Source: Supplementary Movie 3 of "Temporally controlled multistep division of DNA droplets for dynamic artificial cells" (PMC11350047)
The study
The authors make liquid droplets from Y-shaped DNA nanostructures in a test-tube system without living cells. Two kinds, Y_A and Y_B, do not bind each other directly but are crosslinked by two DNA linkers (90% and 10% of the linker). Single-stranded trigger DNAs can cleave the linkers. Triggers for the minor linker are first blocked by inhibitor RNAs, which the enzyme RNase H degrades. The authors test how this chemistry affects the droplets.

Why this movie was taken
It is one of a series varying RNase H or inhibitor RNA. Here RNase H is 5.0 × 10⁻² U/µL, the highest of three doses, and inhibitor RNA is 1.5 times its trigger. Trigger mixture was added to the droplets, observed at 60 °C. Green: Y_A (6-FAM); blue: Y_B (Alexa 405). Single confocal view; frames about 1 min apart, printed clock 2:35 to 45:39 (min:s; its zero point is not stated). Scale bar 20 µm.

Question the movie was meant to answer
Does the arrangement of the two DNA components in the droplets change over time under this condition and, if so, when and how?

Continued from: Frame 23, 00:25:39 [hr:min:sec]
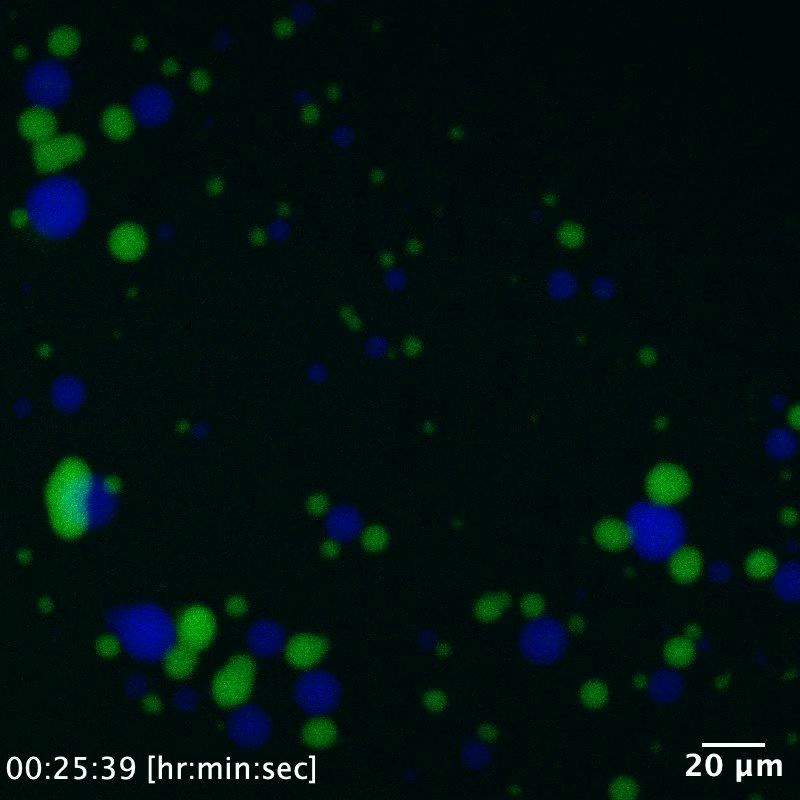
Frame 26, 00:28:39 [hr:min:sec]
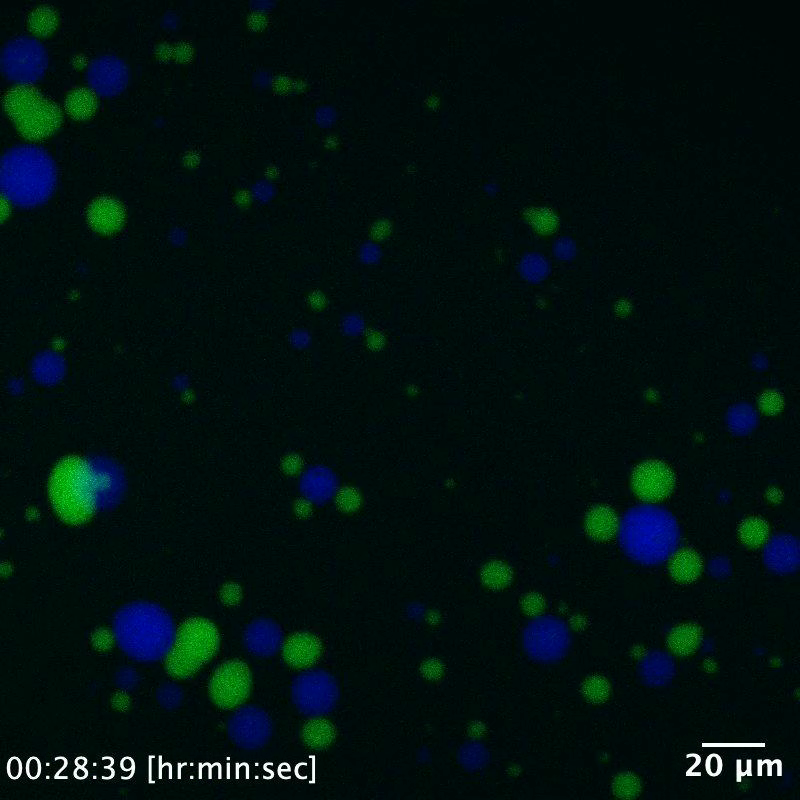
Separation is now essentially complete across most of the field, and the remaining change is like fusing with like. In the upper-left cluster, the Y_A bar and the bead touching it form a broad neck and become one lobed body. At far lower left, the bean-shaped Y_A lobe and its smaller neighbour beside Y_B close their waist into a capsule, the Y_A pear next to them fills in to an oval, and the tapered tip on the Y_B body is absorbed into a sphere. Small bodies finish sooner: the central Y_A rod is already round, while the larger upper-left merger is still lobed, as viscous relaxation predicts. So self-binding remains intact and fluid, as expected if only the crosslinkers were cut.

Y_A and Y_B still touch in several clusters without remixing. The last overlap on the largest right-hand droplet has gone, leaving a round Y_B core beside three Y_A beads.

In the large left droplet, a small Y_A bead moves across the Y_B area and appears to join the main Y_A body as a protrusion. This favours bodies stacked in depth over a crosslinked mixed phase, although residual linker cannot be excluded.

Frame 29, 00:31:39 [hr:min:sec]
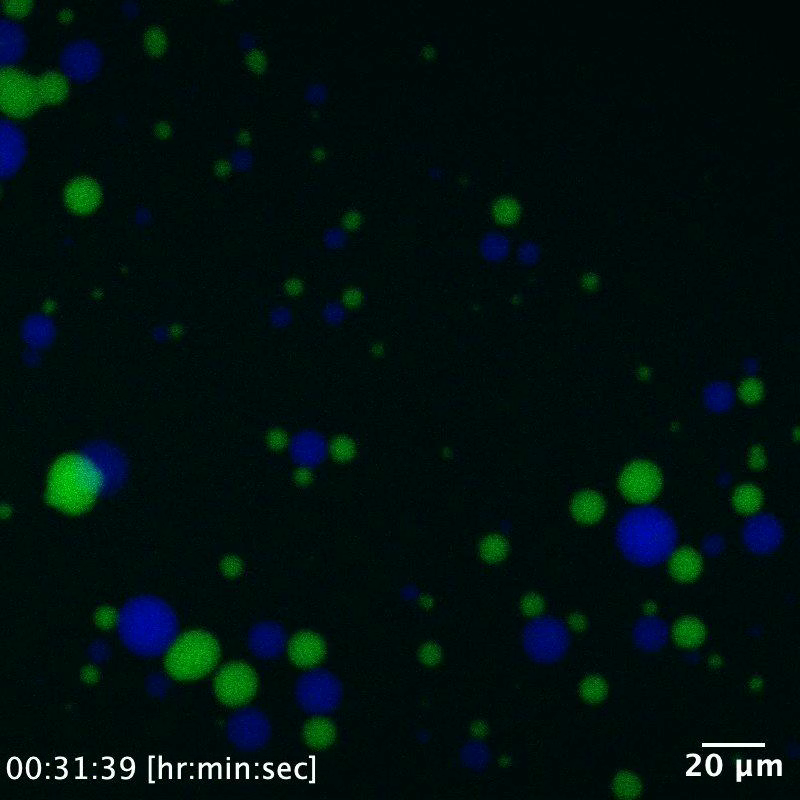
Surface tension is now finishing the job: each component fuses and rounds up within its own kind, with no sign of Y_A and Y_B remixing. In the upper-left cluster, the lobed Y_A body has become nearly round, then its neighbouring Y_A bead joins it through a fresh neck. Near the top, two paired small Y_A beads merge into a rod that shortens to an oval, the pear-shaped Y_A body at upper right becomes a sphere within three minutes, and the larger lower-left capsule is still slightly oval. Self-binding therefore remains fluid long after adhesion between unlike bodies was lost.

In the large left droplet, Y_A has absorbed its protruding bead and is almost spherical. The small bump left on its outer side is a second Y_A bead, which came in from the surrounding solution, touched at 29:39 and is now being absorbed. The overlap with Y_B has shrunk to a lens between two rounded outlines, further favouring bodies stacked in depth over residual crosslinked material.

One Y_A bead has drifted about 5 µm from the largest right-hand Y_B core, so that contact was not permanent adhesion.

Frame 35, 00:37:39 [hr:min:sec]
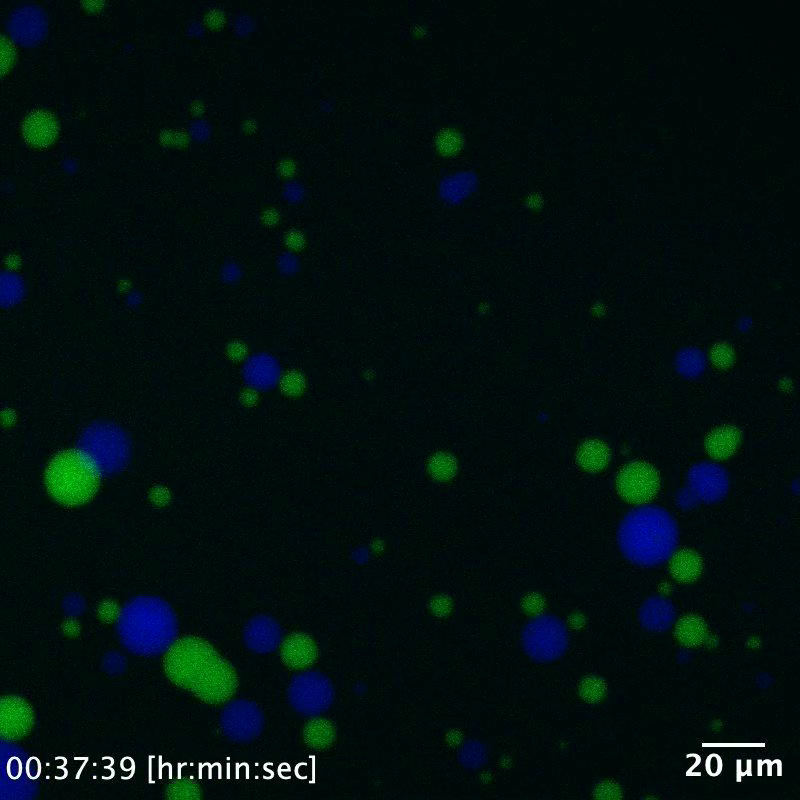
The system is now coarsening: separated bodies fuse with their own kind and Y_A and Y_B never remix. In the lower-left cluster, two large Y_A bodies that had sat side by side for minutes join at a neck, which widens into a capsule with only a slight waist. At left, a small Y_B body is absorbed by its larger neighbour within about three minutes. At upper centre, two Y_B bodies meet and shorten into an oval, while two small Y_A beads near the top left are only beginning to join. Fusion thus seems limited by how soon drifting bodies meet, followed by relaxation that slows with size.

Unlike bodies still touch but keep sharp boundaries, as expected if the linkers are largely gone and only same-kind sticky ends pair. In the large left pair, Y_A is now a smooth sphere and its overlap with Y_B has shrunk to a thin sliver, making stacking in depth the best explanation and residual crosslinked material unlikely.

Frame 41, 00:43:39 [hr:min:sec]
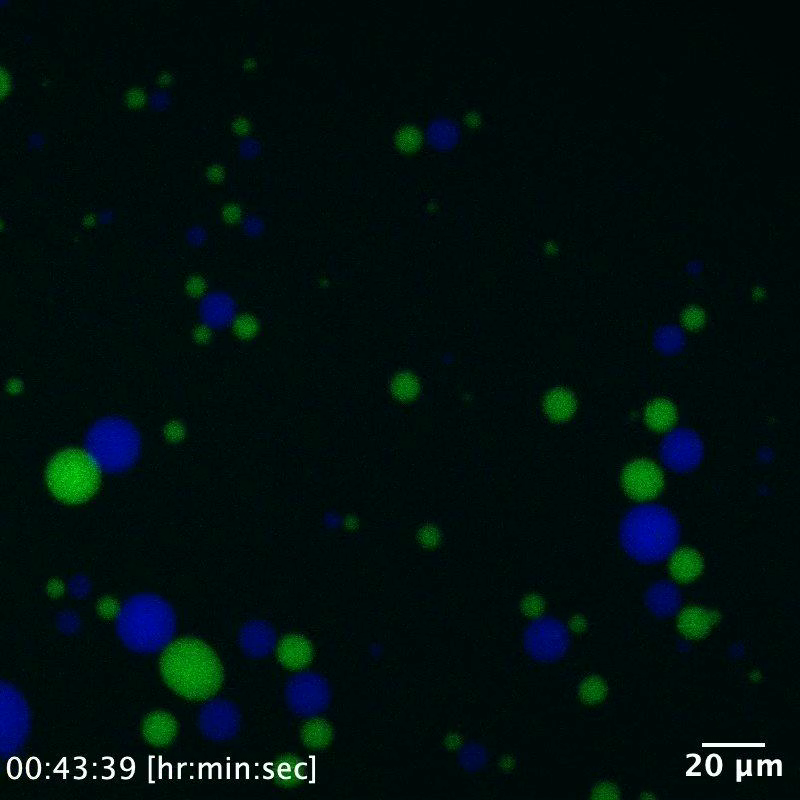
The system is now approaching a stable end state: two populations of single-component droplets that fuse only with their own kind. Like-kind meetings end in absorption. At right, a small Y_B body joins its larger neighbour as a tapered tip and is gone within about four minutes, and Y_A beads beside the largest right-hand Y_B core absorb small Y_A bodies just as quickly. The larger lower-left Y_A capsule loses its waist but is still oval after six minutes, again showing viscous relaxation slowing with size.

Selective fusion probably explains the alternating Y_A/Y_B chain at right: touching like bodies merge, whereas unlike bodies stay as separate spheres side by side. Some of these contacts persist, so weak residual attraction is possible, but slow diffusion would also keep large droplets together.

In the large left pair, the overlap has almost vanished as Y_B brightens and broadens, probably by shifting into the focal plane, which strengthens the stacking explanation.

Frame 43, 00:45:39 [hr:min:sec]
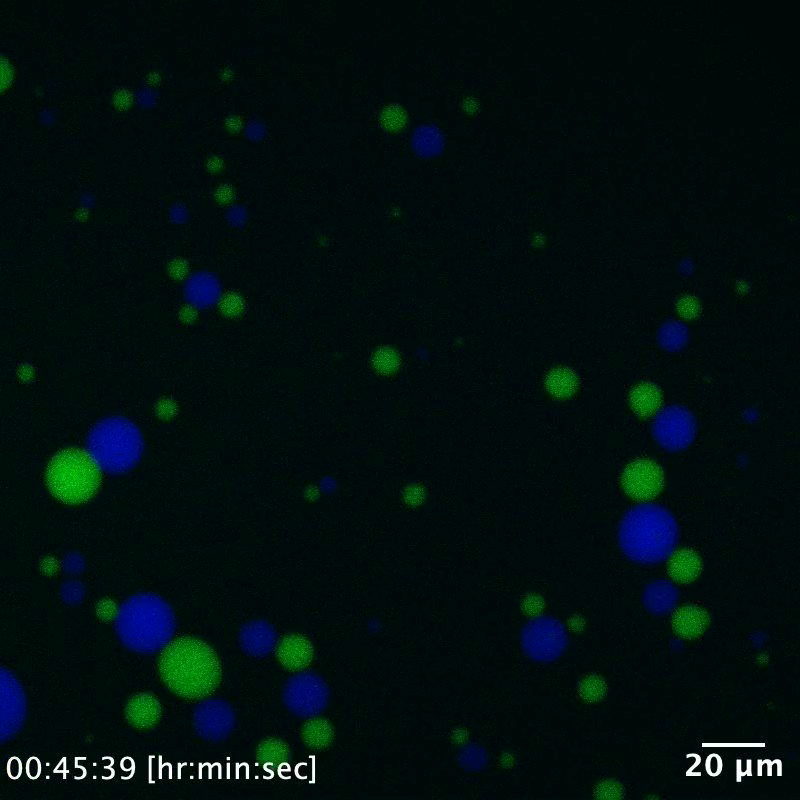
Separation is complete, and only slow like-with-like coarsening continues. At lower right, the small Y_A body joining a larger Y_A bead first makes a pear shape, then is almost fully absorbed within two minutes. In the chain at right, a tiny Y_A body beside the top Y_A bead drifts into contact and becomes a small tip on it, although that bead also touches Y_B. The large lower-left Y_A capsule is now nearly round.

Unlike bodies keep drifting apart: near the top, both Y_A beads move away from the Y_B body between them, and a gap in the right-hand chain widens. Those contacts were therefore weak or incidental, probably because few linkers remain. The large left pair is unchanged, with only a trace of overlap.

At this RNase H dose, then, mixed droplets demixed by about 8 minutes on the clock, began detaching around 12–15, and were mostly separate Y_A and Y_B droplets by about 25. The frames do not report linker cleavage directly, so its timing remains inferred.

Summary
Y-shaped DNA nanostructures Y_A and Y_B condense into liquid droplets, and two linkers, 90% and 10%, hold them in one mixed phase. Triggers cleave the linkers, and RNase H should release the minor-linker triggers by degrading their inhibitor RNA. At 2:35 the components were largely mixed, with Y_A already enriched at the rims. Mottling strengthened from about 4:35, and by 8:35 most droplets contained distinct Y_A-rich and Y_B-rich domains, with Y_A budding at their surfaces. Domains then coarsened while the phases still adhered, probably through remaining linker. Small droplets showed possible detachment at 12:01 and clear detachment by 15:01, mid-sized ones followed at 16–18 minutes, and the largest resolved between about 20 and 28 minutes. The area shared by both components fell from about 28% at 15:01 to 5% at 21:42 and under 1% at the end. Each component stayed cohesive and fluid, so its self-binding evidently survived: like bodies fused and rounded up, whereas touching unlike bodies kept separate identities. By 45:39 the field held essentially single-component Y_A and Y_B droplets, with only slow like-with-like coarsening left.

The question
Yes. The arrangement changes from mixed droplets (2:35), through patterned droplets with Y_A-rich and Y_B-rich domains (8:35–10:35), to detached single-component bodies (clear at 15:01, widespread by 21:42, nearly complete at 28:39 and maintained at 45:39). The movie answers whether and how the arrangement changes clearly, for this condition. Timing is clear only relative to the printed clock, whose zero is unstated, and varies with droplet size.

The companion movies show that the dose matters. With the same inhibitor, overlap falls below 10% at about 21 minutes here, 32 minutes at half the RNase H and 70 minutes at a quarter. At the half dose, it does so at about 21, 32 and 42 minutes with 1.0, 1.5 and 2.0 times inhibitor. Domains nevertheless appear by roughly 7–10 minutes in all five, and at low enzyme or high inhibitor the patterned droplets stay attached far longer. That supports early major-linker cleavage followed by delayed, RNase H-timed minor-linker cleavage, although coarsening also slows at low dose, each condition is one movie, and no movie shows linkers, triggers or enzyme activity directly.

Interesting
First, Y_A repeatedly forms outer buds around a Y_B core, and its rim enrichment precedes visible domains. The phases may differ in surface tension, viscosity or volume fraction. I am confident of the pattern, less of its cause; swapping dyes, varying the Y_A:Y_B ratio and imaging in 3D would test it.

Second, large droplets separate later than small ones, by roughly ten minutes. Trigger penetration may be slow, or linkers may be cut on time while viscous transport lags. Size is not everything: of two droplets about 27 µm across, one formed domains about three minutes before the other. Labelled triggers and linkers carrying a FRET pair would show whether cleavage fronts move inward, and photobleaching recovery would measure mobility.

Third, some Y_A/Y_B contacts persist to the end, including parts of the alternating chain at right, while others drift apart. Residual linker could hold a few pairs, but slow diffusion of settled droplets and blocked unlike fusion could suffice; in other DNA droplets, too, only those with complementary sticky ends fuse (PMC10415743). I slightly favour the latter. Pulling pairs apart with optical tweezers, adding excess unblocked triggers, or comparing linker-free droplets would distinguish these.

